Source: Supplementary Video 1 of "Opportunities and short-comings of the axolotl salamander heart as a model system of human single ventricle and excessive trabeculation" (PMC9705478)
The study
The authors compare the form and function of the axolotl (Ambystoma mexicanum) heart, which has two atria but a single undivided ventricle with one inlet and one outlet, with human hearts that have a double inlet left ventricle or excessive trabeculation.

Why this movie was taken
It is the visual test of how blood streams travel through the heart. Two small axolotls (about 6.6 g, 10 cm) were anaesthetised with propofol, the whole heart was surgically exposed, and the sinus venosus (the venous entrance chamber) was cannulated with a PE20 catheter without blocking it. Evans Blue, a blue dye marking the blood it enters, was infused at 5 µl/min for 1.68 min (8.4 µl in total). Single-panel colour view, filmed with a smartphone camera at about 119 frames per second. No labels, clock or scale bar are seen in the first and last frames; orientation, playback speed and which animal is shown are not stated.

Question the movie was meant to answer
How does dye entering through the sinus venosus distribute within the beating heart over time?

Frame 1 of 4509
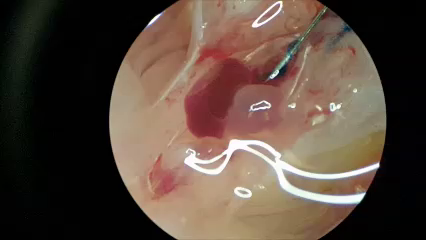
This is an axolotl heart, a pump with two atria feeding one undivided ventricle. Systemic venous blood normally collects in the sinus venosus and passes to the right atrium, while pulmonary venous blood returns to the left. Both streams then cross a shared atrioventricular inlet into the ventricle, whose wall is largely a sponge of trabeculae, and leave through the single outflow tract. With no septum the streams could mix freely, though in other amphibians trabeculae and flow patterns are thought to keep them partly apart. Evans Blue binds plasma albumin and so travels with the blood it enters; infused into the sinus venosus, it tests where the systemic venous stream goes.

The heart appears to be caught with its atria full and its ventricle largely emptied, near the end of ventricular contraction. The large, smooth, deep-red chamber is probably atrium, its thin wall showing the blood inside. The rounded, paler chamber overlapping it is probably the ventricle, where squeezed muscle holds little blood, although one frame cannot fix the phase. The dye-loaded catheter ends beside these chambers, with dark dye near its tip, but neither chamber is visibly stained, so this serves as the baseline before dye arrives.

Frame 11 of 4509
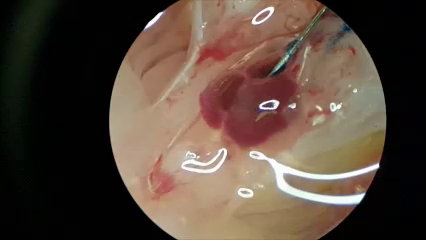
The ventricle has relaxed and filled while the atrium emptied into it, confirming the earlier identification of the two chambers. The atrium shrinks from a large, smooth sac to a smaller, creased one as the ventricle widens and turns from pale to deep red. Because volume moves from one to the other, this is probably atrial contraction pushing blood through the shared inlet, although elastic recoil of the relaxing ventricle could help draw it in.

The red reaches the ventricle's outer edge, as expected if blood enters the spaces between trabeculae and not just a central cavity. The patch nearest the atrium stays paler, perhaps because the muscle there is thicker or less filled. Most of the transfer is over within about eight frames, so filling is brief, although the creased atrium still holds some blood to give. No Evans Blue is visible in the ventricle, so this beat shows only undyed blood and its baseline colour when full.

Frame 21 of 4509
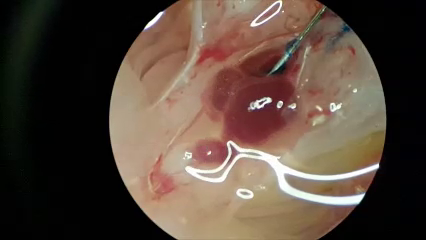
The ventricle finishes filling and begins to eject. The pale patch nearest the atrium has turned deep red, so it was probably just the last part to fill, which weakens my suggestion of thicker muscle there. The atrium, now nearly emptied, has collapsed into a small, pale, brownish fold against the swollen ventricle.

Beyond the ventricle a rounded red chamber swells where only pale tissue showed before. It is most likely the outflow tract, although its connection to the ventricle is hidden. When it first reddens the ventricle is still large and deep red, so this is the opening of ejection: a small share of the ventricle's blood is enough to distend the narrow outflow tract, while most still lies in the ventricle and between its trabeculae.

Because the outflow tract fills only after the atrium has emptied, the inlet valves have probably closed by now, although they cannot be seen. The ejected blood looks plain red, so no Evans Blue has visibly passed through yet.

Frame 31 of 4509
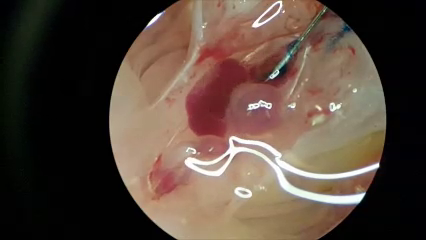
The ventricle now drives its main ejection, and the atrium refills at the same time. The ventricle shrinks from a full, deep-red chamber into a round, pale muscular ball while the outflow tract first swells further and darkens, as expected if the ventricle feeds it directly.

The atrium simultaneously unfolds from a pale remnant into a lobed, thin-walled, deep-red sac, so venous return is stored while the ventricle contracts. Descent of the inlet as the ventricle shortens may help draw this blood in.

Most of the emptying is quick; the outflow tract then narrows and pales, probably by elastic recoil or its own muscle contraction driving blood onward. The ventricle's faint purple cast could be residual blood seen through muscle, so it does not establish that Evans Blue has arrived; the atrium still looks plain red. With full atrium, contracted ventricle and draining outflow tract, the heart is back near the state in which it started, about one beat later.

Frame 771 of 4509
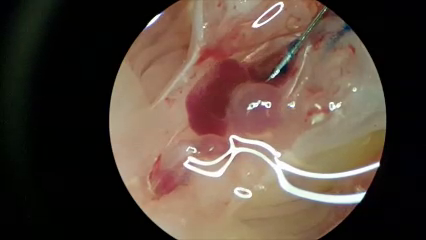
The heart is still beating in the same sequence and its blood is visibly unchanged: about 22 beats on, the full atrium, pale contracted ventricle and drained outflow tract match their earlier state in size and tint. The pump therefore seems stable under anaesthesia with the catheter in place, with one beat every 33 to 34 frames. No Evans Blue has visibly entered the chambers, perhaps because infusion has not begun or the dye is still too dilute to show against haemoglobin; the ventricle's faint purple cast has not deepened, so it is probably not dye.

Each beat passes blood in a clear relay. The atrium collapses as the ventricle fills quickly, with the outflow tract empty and pale; the ventricle then blanches as the outflow tract swells and the atrium begins refilling. The outflow tract stays distended after most ventricular emptying, then pales, supporting its role as a brief reservoir.

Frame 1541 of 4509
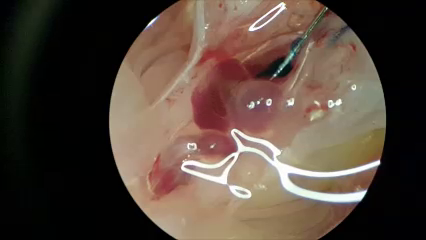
Evans Blue now appears to be collecting at the venous entrance, before any clear staining downstream. At the catheter tip, where tissue was brownish red with only a little dark dye, there is now a blue-black pool that persists through the beat, most likely dye-laden blood in the sinus venosus. Dye that leaked outside or behind the vessel could look similar.

The pool is smallest when the atrium is full and widens as the atrium empties. The swollen atrium probably covers part of the sinus, though venous refilling could also enlarge it.

Little of this dye has visibly moved on. The atrium stays red to maroon, the outflow tract swells crimson with each ejection, and the contracted ventricle is at most slightly more purple. Slow infusion into a larger venous flow probably dilutes the dye below what shows against haemoglobin. The relay of atrium, ventricle and outflow tract is unchanged, so pumping still seems unimpaired.

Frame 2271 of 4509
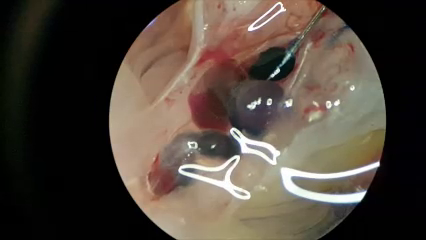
Evans Blue has now passed through the pump: dyed systemic venous blood reaches the ventricle and leaves by the outflow tract. The relaxed ventricle fills almost black instead of deep red, its contracted wall keeps a dusky tint from residual dyed blood, and the outflow tract darkens with each ejection. This makes the pool at the catheter tip, now much larger, very likely sinus venosus and not just a leak.

Dye now distinguishes two atrial compartments: a red outer part and a dark part nearer the ventricle, with a sharp border when full. The red part is probably left atrium carrying mostly undyed pulmonary blood, and the dark part dyed right atrium beside or behind it, so what I called "the atrium" was probably both. A persistent border means little blood crosses between them.

Inside the ventricle, dye spreads widely but unevenly: the side facing the outflow tract darkens first and most, while the opposite rim lags by about five beats and is still maroon. The outflow tract also fills maroon, then turns grey-black later in the same ejection, beat after beat. Equally deep undyed blood earlier showed almost no such shift, so the less dyed blood probably leaves first and mixing is incomplete, at least near the visible surface. Chamber sequence and emptying look unchanged.

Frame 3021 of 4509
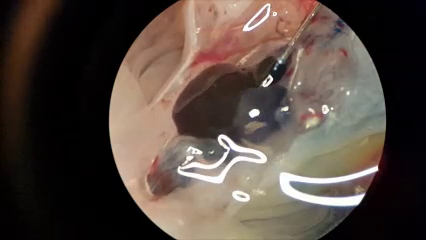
Evans Blue has now probably recirculated, so blood reaching both atria carries dye. The outer atrial part, probably left atrium, was still mostly red about 22 beats ago and darkened steadily in between; it now fills brown-black like its neighbour. A faint border persists when full, which suggests two overlapping compartments whose blood no longer differs much in dye. Return through the lungs would explain why it darkened more than ten beats after the right atrium. Direct crossing is also possible, since salamander atria always communicate below the septum's free edge (PMC9285691) and the axolotl septum is partly perforated (PMC5570274), but should have shown sooner if large.

The ventricle now fills dark out to its rim, without the earlier maroon side, and the outflow tract no longer starts maroon. The ventricle's outflow side peaked about four beats into this interval and has since lightened, as expected when a concentrated first pass is diluted. Because both inflows carry dye, this evenness no longer shows whether the ventricle mixes its streams; the earlier beats were the better test.

At the sinus venosus, the blue-black pool has shrunk toward the catheter tip, with browner blood around it, so venous flow is probably clearing dye as infusion slows or stops. Neighbouring tissue looks bluer, from perfusion or leakage. The chambers still fill and empty in sequence.

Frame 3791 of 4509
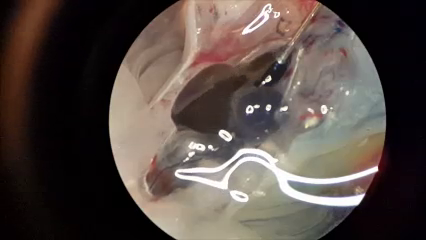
Evans Blue now seems close to evenly distributed in the circulating blood. About 21 beats on, the full atria are the same brown-black, the relaxed ventricle again fills dark throughout, and the outflow tract still swells with dusky blood that keeps one tint through ejection. The atria hold steady while the blue component at the sinus venosus and far side of the ventricle eases slightly, as expected when the last concentrated dye mixes into the whole blood volume. A plateau fits dye held in plasma by albumin and recirculating. Lower oxygen could add to the browning, so colour alone does not measure dye.

The heart now appears to beat about a tenth more slowly, near 37 frames per beat against 33 to 34 before, without losing its sequence. Deeper anaesthesia, cooling, or an effect of the infusion are possible causes, as is a change in camera timing.

The contracted ventricle stays blue-purple, probably because dyed blood remains between its trabeculae; dye entering the muscle is also possible. As the atria refill, a dark zone first appears next to the ventricle, then spreads into a broad wedge, while the outer part stays a little lighter. This supports two overlapping compartments, with greater blood depth now making much of the contrast. Dark dye persists at the catheter tip, so the sinus venosus is not fully cleared.

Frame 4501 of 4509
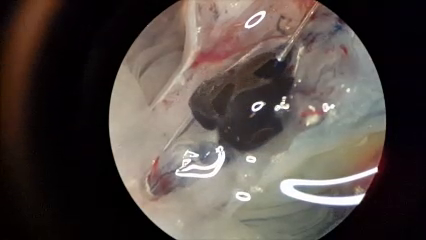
The heart ends the recording as a working pump circulating dyed blood, with little change since about 20 beats ago. The atria fill to the same brown-black, then collapse quickly into creased lobes as the ventricle swells from dusky blue-purple to nearly black out to its rim. The outflow tract is pale during this filling and darkens in ejection, so emptying and relay look preserved despite the dye. The beat quickens again to about 35 frames, so the earlier slowing was mild and partly reversed.

This plateau supports dye being held in plasma and recirculating, while the small pool still at the catheter tip probably reflects slow washout of the sinus venosus. The contracted ventricle's steady tint fits blood retained between trabeculae, although dye could also have entered the muscle.

The informative beats were the earlier ones, when one atrial compartment stayed mostly red. Dyed systemic blood then spread through much of the ventricle but reached its two sides at different times, and the outflow tract carried less dyed blood first, suggesting substantial but incomplete mixing. Surface colour cannot show how the streams are arranged deeper inside.

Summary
The axolotl heart moves blood in relay: veins fill the sinus venosus and atria, the atria empty into one undivided ventricle, and its contraction swells the outflow tract, which probably stores blood briefly before draining. About 131 beats pass without an obvious pause. Each takes 33 to 34 frames until about frame 2700, about 37 at frames 3360 to 3600, and about 35 near the end, a mild slowing unless camera timing changed. True seconds are uncertain: at 119 frames per second the heart would beat over 200 times a minute, whereas about 30 to 50 is reported for anaesthetised axolotls (PMC5570274), so playback is probably not at that rate.

Blood stayed visibly undyed through frame 771. Evans Blue began to spread from the catheter tip at about frames 1000 to 1150 and formed a clear pool, most likely in the sinus venosus, by 1541. The pool was most concentrated at about frames 2040 to 2270. Dye was halfway to its plateau in the outflow tract and adjoining side of the ventricle by about 1920 to 1980, in the visible right atrium by about 2100, at the far ventricular rim by about 2160, and in the outer atrial compartment, probably left atrium, only by about 2530. By 3021 all chambers were dark and the pool had shrunk. Frames 3791 to 4501 show a plateau, as expected for albumin-bound dye retained in plasma.

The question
The movie answers this largely for the visible surface. Dye collects at the venous entrance, enters one atrial region, spreads through much of the ventricle and leaves by the outflow tract while the other atrial region remains mostly red. Systemic blood therefore is not confined to a small part of the ventricle. Mixing is nevertheless incomplete: the far ventricular rim lags the outflow side by about five beats, and in the first-pass beats the outflow tract starts maroon and turns darker during ejection. By frame 3021 both atrial regions carry dye, so later uniformity cannot test mixing. Surface colour does not resolve deep streams, overlapping chambers are hard to separate, and the arterial branches are not clearly followed.

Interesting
First, the outflow tract shifts from maroon to dark within single ejections at about frames 2030 to 2330. Equally deep blood barely shifts before dye and does not after equilibration, so less dyed blood probably leaves first. Confidence in the shift is fairly high, but which arteries receive each part is unknown. One axolotl account instead has oxygen-poor blood leaving first (PMC5570274). Dye could be infused into each atrium separately while sampling the arterial arches, or streams tracked by Doppler or particle imaging.

Second, the outer atrial compartment darkens about 13 beats after its neighbour. Salamander atria always communicate below the septum's free edge (PMC9285691), but a sharp colour border held meanwhile, so return through the lungs is more likely than a large leak. Briefly clamping the pulmonary veins would separate these, with histology of the septum.

Third, the ventricle's outflow side peaks near frame 2400, about a quarter above its later plateau, as the sinus venosus clears. This holds when colour is compared with nearby tissue, so camera shifts do not explain it, and it fits a first pass later diluted into the whole blood volume. Such a curve could yield cardiac output, but only with known frame timing, infusion times, calibrated absorbance and timed blood samples.

